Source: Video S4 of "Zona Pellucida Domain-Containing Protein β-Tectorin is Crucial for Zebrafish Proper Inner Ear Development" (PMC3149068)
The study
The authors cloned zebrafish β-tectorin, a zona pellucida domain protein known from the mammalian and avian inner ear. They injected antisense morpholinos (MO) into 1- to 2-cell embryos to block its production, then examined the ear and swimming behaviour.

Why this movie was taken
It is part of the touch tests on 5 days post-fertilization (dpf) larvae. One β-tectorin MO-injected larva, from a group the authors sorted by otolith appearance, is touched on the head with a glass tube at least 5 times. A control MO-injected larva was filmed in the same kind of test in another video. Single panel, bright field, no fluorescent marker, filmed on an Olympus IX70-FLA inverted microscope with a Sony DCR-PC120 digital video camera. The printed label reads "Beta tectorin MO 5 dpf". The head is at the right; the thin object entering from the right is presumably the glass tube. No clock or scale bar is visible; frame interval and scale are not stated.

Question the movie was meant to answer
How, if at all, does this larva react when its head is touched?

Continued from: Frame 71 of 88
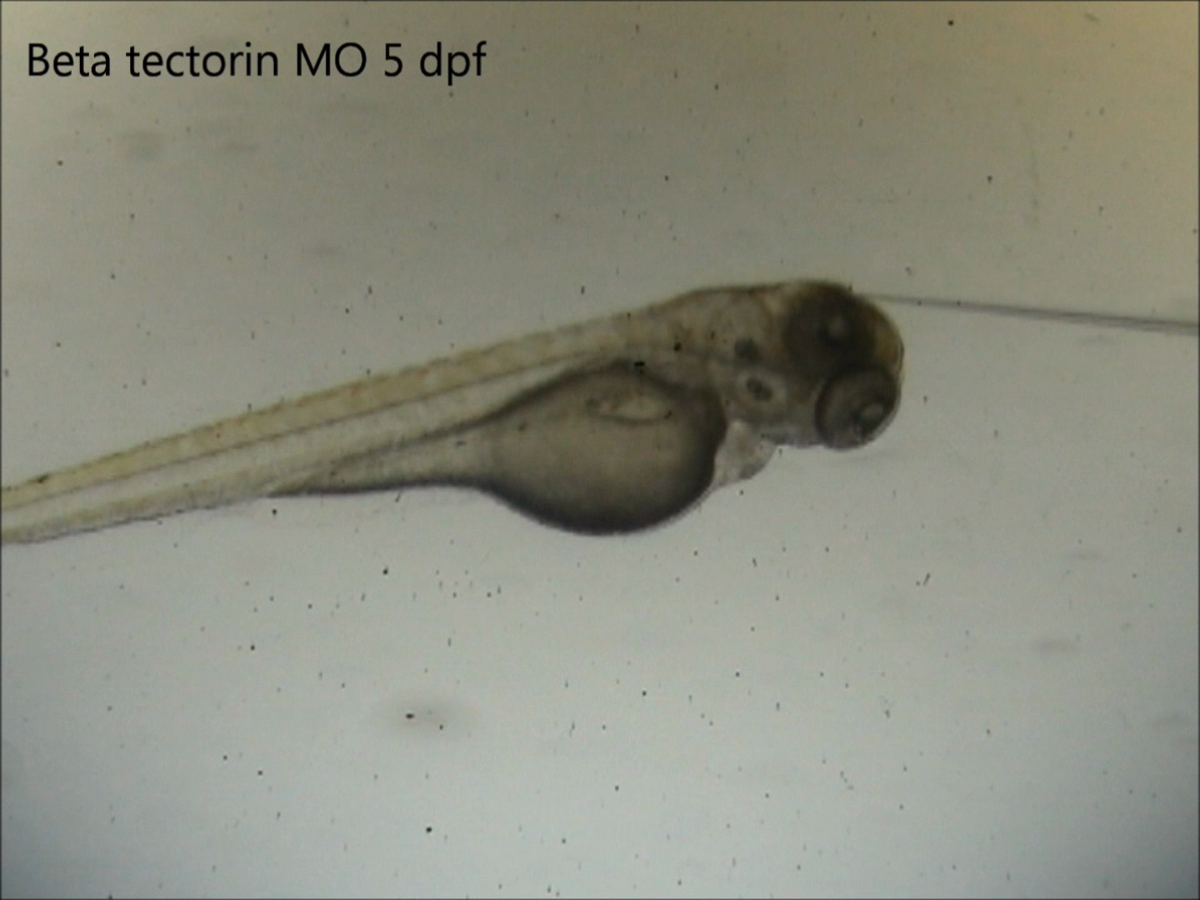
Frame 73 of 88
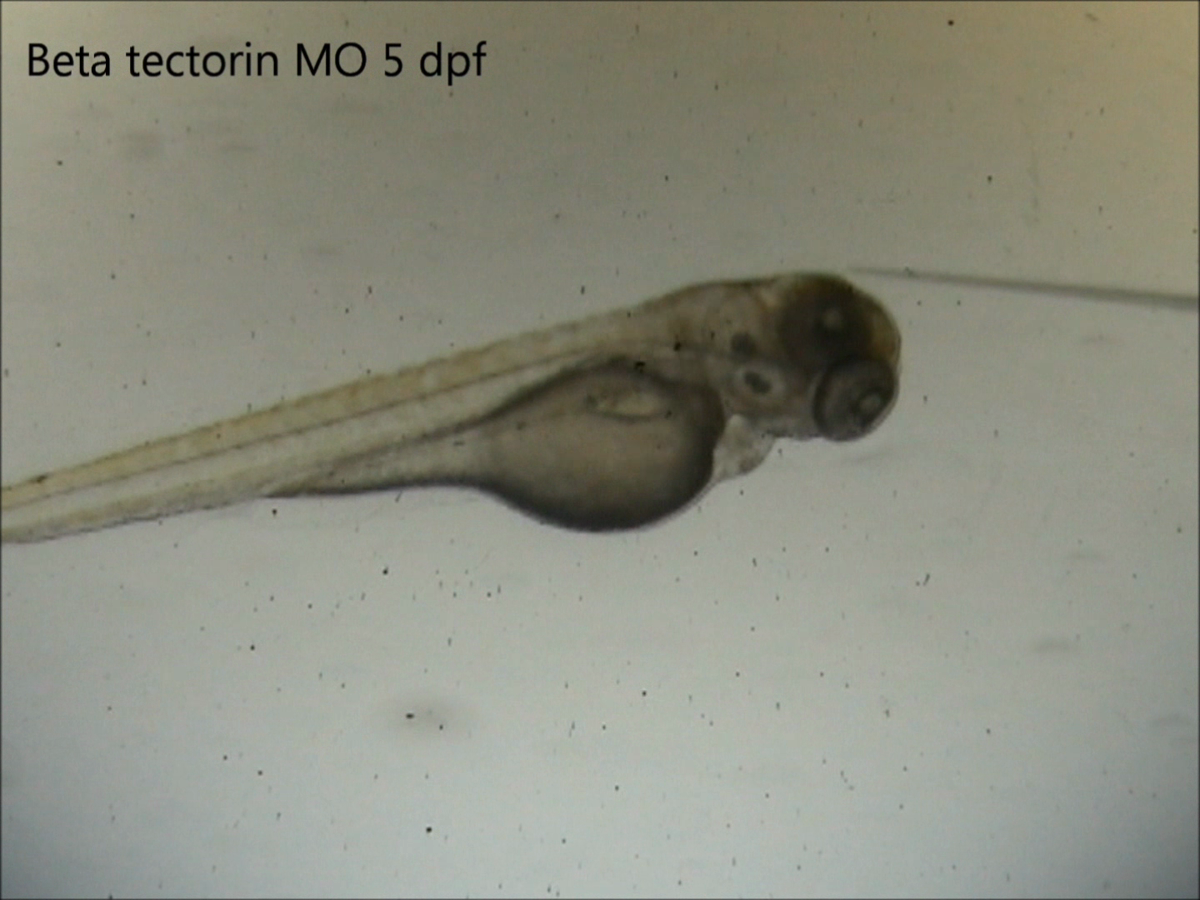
The larva's head comes back up as the tube lifts, and the firm touch has still not produced an escape. While the tube stays down the head holds its lowered position, and the whole larva is shoved tailward by nearly a tenth of an eye's width, the far trunk included. In the last frame the tube rises, though it still lies along the top of the head. The head recovers about half of its sinking, the yolk rises by less toward its rear, and the body slides part of the way back. The gradient seen during the push now runs in reverse.

This fits a passive pivot returning as the load eases, probably helped by elastic trunk tissue, and makes the weak bend I left open after the last touch less likely: the head both sank and returned in step with the load. An active counter-bend could also bring the head back, but no trunk curvature, tail beat or fin stroke supports one.

The sequence repeats the earlier press, so failure to respond to a load that visibly moves the head now looks reproducible. It still cannot separate a sensory, central or muscular fault from poor general health.

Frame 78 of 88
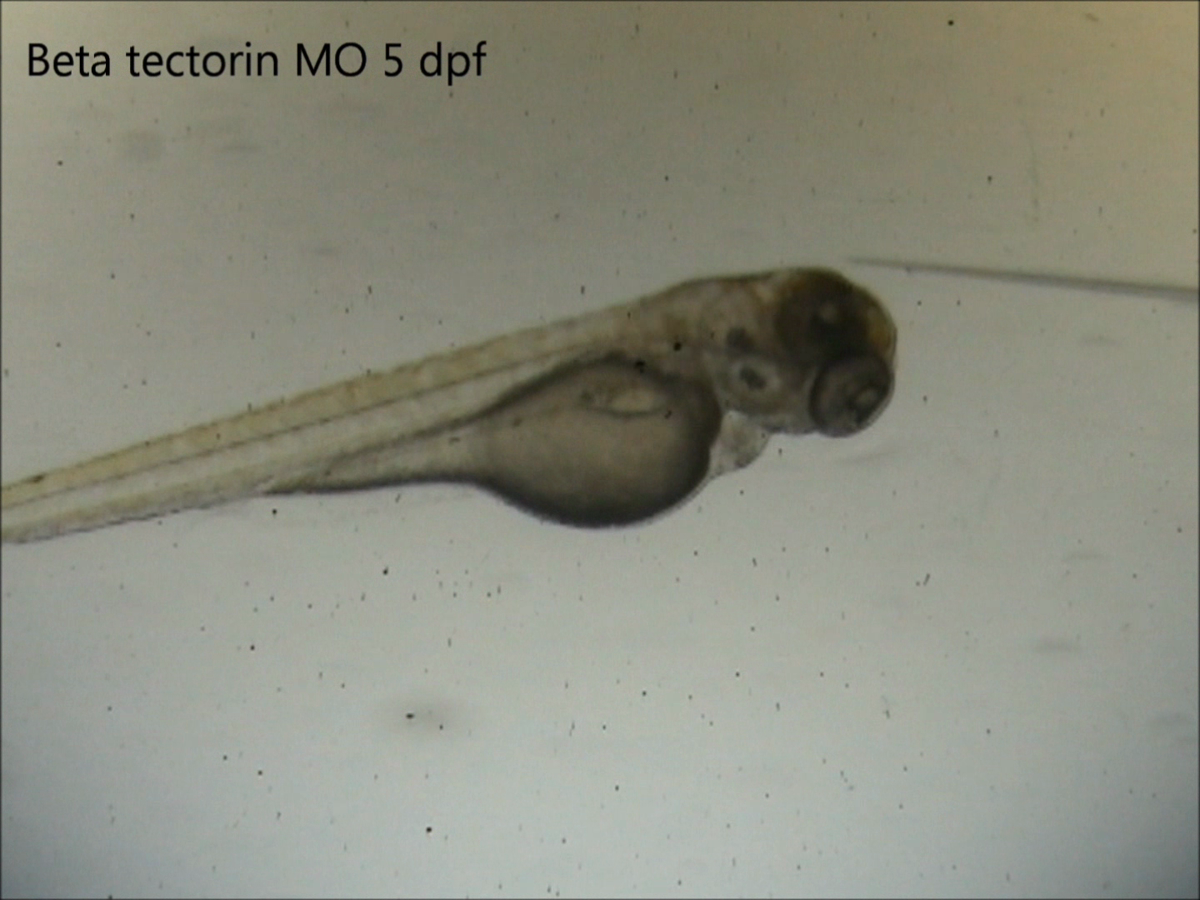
The larva's touch-escape circuit stays silent through the end of this touch: the trunk remains straight, the pectoral fin stays folded, and no delayed bend or swim follows. The head rises further as the tube eases, then the tube dips once more and drives it down again by about a fifteenth of an eye's width, with the yolk following by less toward its rear, before the tube separates. This second, smaller press goes unanswered too. Once unloaded the head ends higher than it began, which is probably the remainder of the passive recoil.

The whole larva also rocks back and forth along its length, far trunk included, reversing from frame to frame without curvature, so this is not evidence of swimming. It resembles the rocking that followed the earlier press. The silence after release matches that press and makes a merely slow response less likely, although the unknown frame interval limits how long a delay this excludes. The ear masses keep their places relative to the eyes, so balance remains untested.

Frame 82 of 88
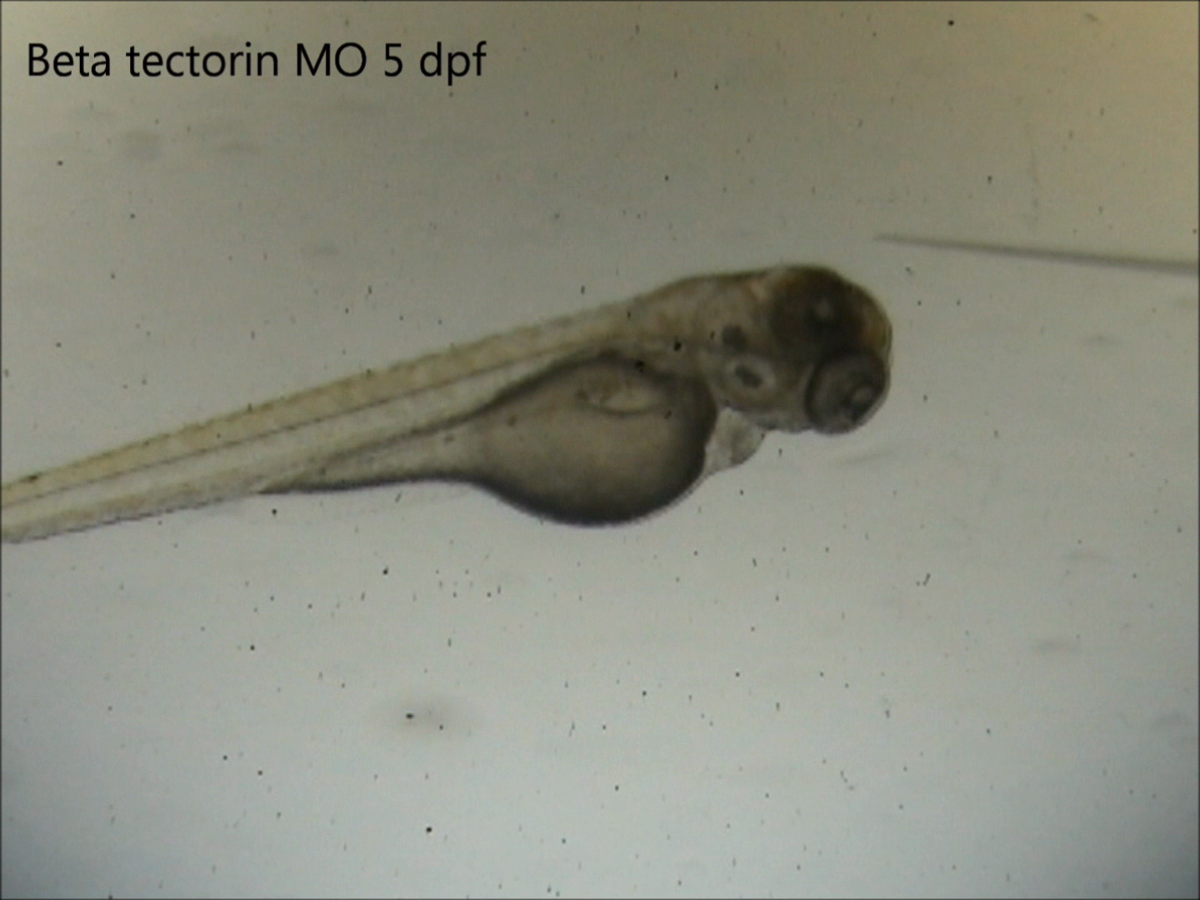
The larva's motor system stays at rest as the tube lifts well clear of the head: no late bend or swim follows, and the pectoral fin shows no clear stroke. The head settles only slightly higher while the tube keeps rising, so the recoil after the firm touch is nearly complete. The slight lengthwise wobble involves the whole body, reverses between frames without trunk curvature, as before, and gives no evidence of propulsion.

This extends the silence after release but does not locate the fault. The trunk is still translucent, without the widespread clouding typical of dead tissue, and the heart was beating during the still stretches earlier; in this interval the wobble hides any beat. The larva was therefore probably alive when touched, though weakness, delayed development or toxicity could still dull its response. The movie shows absent visible movement more securely than it shows a specific sensory or motor defect, and it still cannot tie the silence to β-tectorin's role in the ear.

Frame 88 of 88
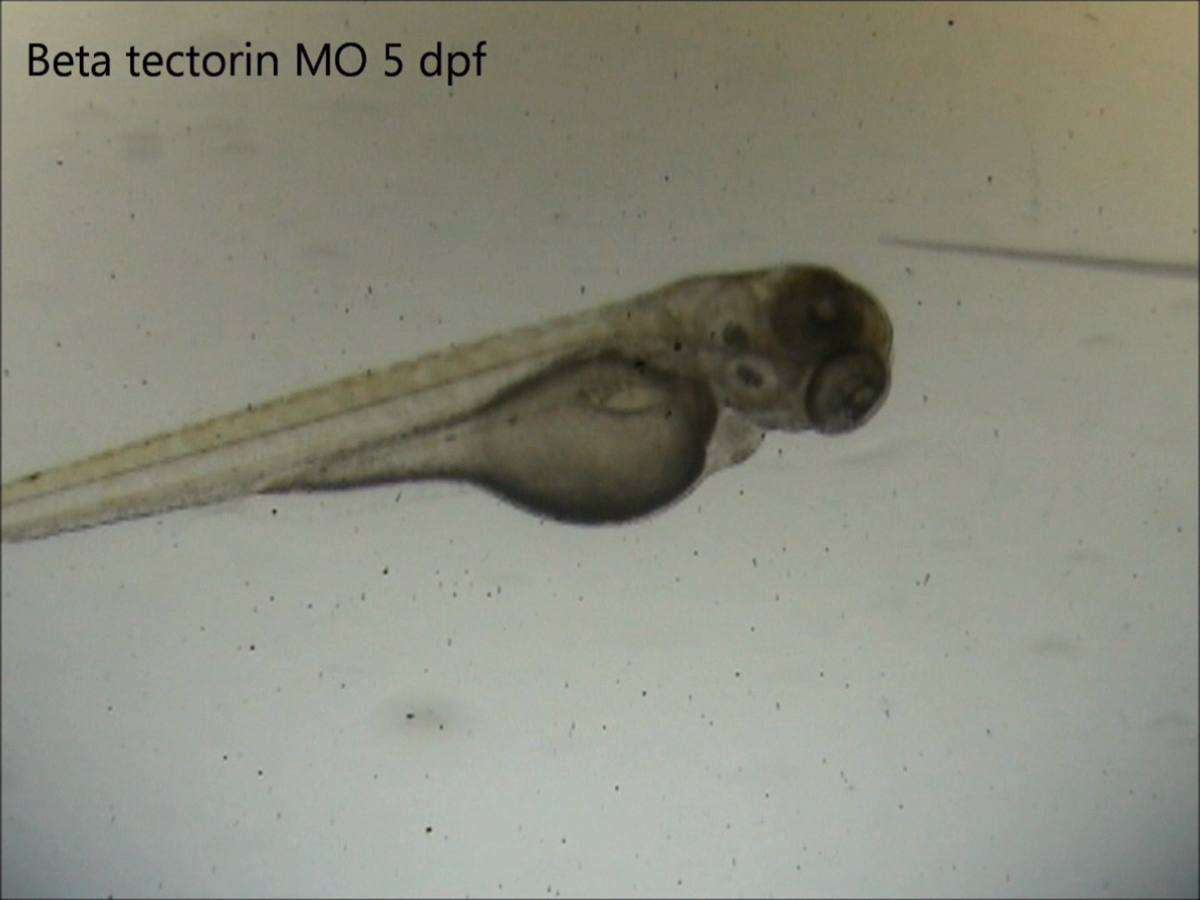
The larva ends the movie without a visible escape, but with its heart beating. As the body comes to rest, the heart's dark core again swells and shrinks between frames while the ear, eyes and yolk beside it stay unchanged. The tube hovers clear of the head and settles only slightly lower, the trunk stays straight, the pectoral fin stays folded, and no late swim starts. No new touch is delivered here, so this interval only extends the silence after the last one.

Across the movie, the larva's body yields to each real press and recoils, ending turned by only about one degree, but its trunk muscles never visibly answer. It also keeps the same tilted pose with both eyes in view. In other work, larvae with otolith defects often fail to hold upright posture, yet a larva that does not move cannot show whether it senses its tilt, so the motor silence hides any balance defect. Touching the tail and stimulating the muscle directly would help separate a sensory or central fault from weak muscle.

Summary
In a healthy larva, trigeminal endings in the head skin sense touch and excite hindbrain reticulospinal neurons, including the Mauthner cells (PMC6449028), which drive trunk muscle on one side into a fast bend, followed by swimming. The inner ear supplies balance signals to the same hindbrain, and β-tectorin probably helps couple otoliths to hair cells.

In this larva the circuit gave no visible output, although its heart was beating. The movie has no clock, so times are frame numbers. The head dipped under the tube at about frames 8, 10, 13 and 16, lightly at frame 45, and most firmly at frames 70–72, with a smaller repeat at frame 75. In the firmest press it sank by nearly a fifth of an eye's width, the yolk following by less toward its rear, as if the front of the body pivoted behind the yolk. Each time it rose again as the load eased. After the firm presses the whole larva, far trunk included, rocked lengthwise and settled by about frames 27 and 83, without bending. A passive pivot, elastic tissue and moving water or dish can explain these movements without trunk muscle.

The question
This larva shows no visible escape when its head is touched: no body bend, no swim and no clear fin stroke. The movie answers this fairly clearly for overt behaviour. Frames 15–17 and 70–78 are the best evidence, because the head visibly yields to the tube and recovers without a response. About seven head dips mark real contacts. In the companion control film, the larva whirls round and leaves the field within about two frames of starting to move, so a response of that size would not have been missed here.

It answers only partly why. A brief twitch could fall between frames, the tail tip is out of view, and the force of each touch is unknown. One larva cannot assign the silence to β-tectorin or the ear.

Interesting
1. The yolk is large, no inflated swim bladder is evident and the heart region may be swollen, whereas the control has a compact belly with a round swim bladder. The beating heart rules out death, but delayed development or morpholino toxicity might still weaken escape. I am confident of the heartbeat and the large yolk, less of the rest. Staging against controls, measuring heart rate, and testing mutants or mRNA rescue would help.

2. Head touch fails although skin sensation can bypass the ear. In a companion film a β-tectorin morphant with fused otoliths does swim off, along a curving path, during the same kind of test. An otolith defect alone therefore explains this larva's silence poorly; the fault may be sensory, central or muscular. I am moderately confident. Tail touch, calcium imaging of trigeminal and Mauthner neurons, and direct muscle stimulation could locate it.

3. The ear vesicle nearer the belly holds a two-lobed dark mass, which looks like two touching or fused otoliths. It could also be one misshapen otolith, or two overlapping in this oblique view. My confidence is modest. Higher-magnification side views, with otolith-matrix and hair-cell labelling, would distinguish these; vestibulo-ocular recordings would test function without requiring swimming.

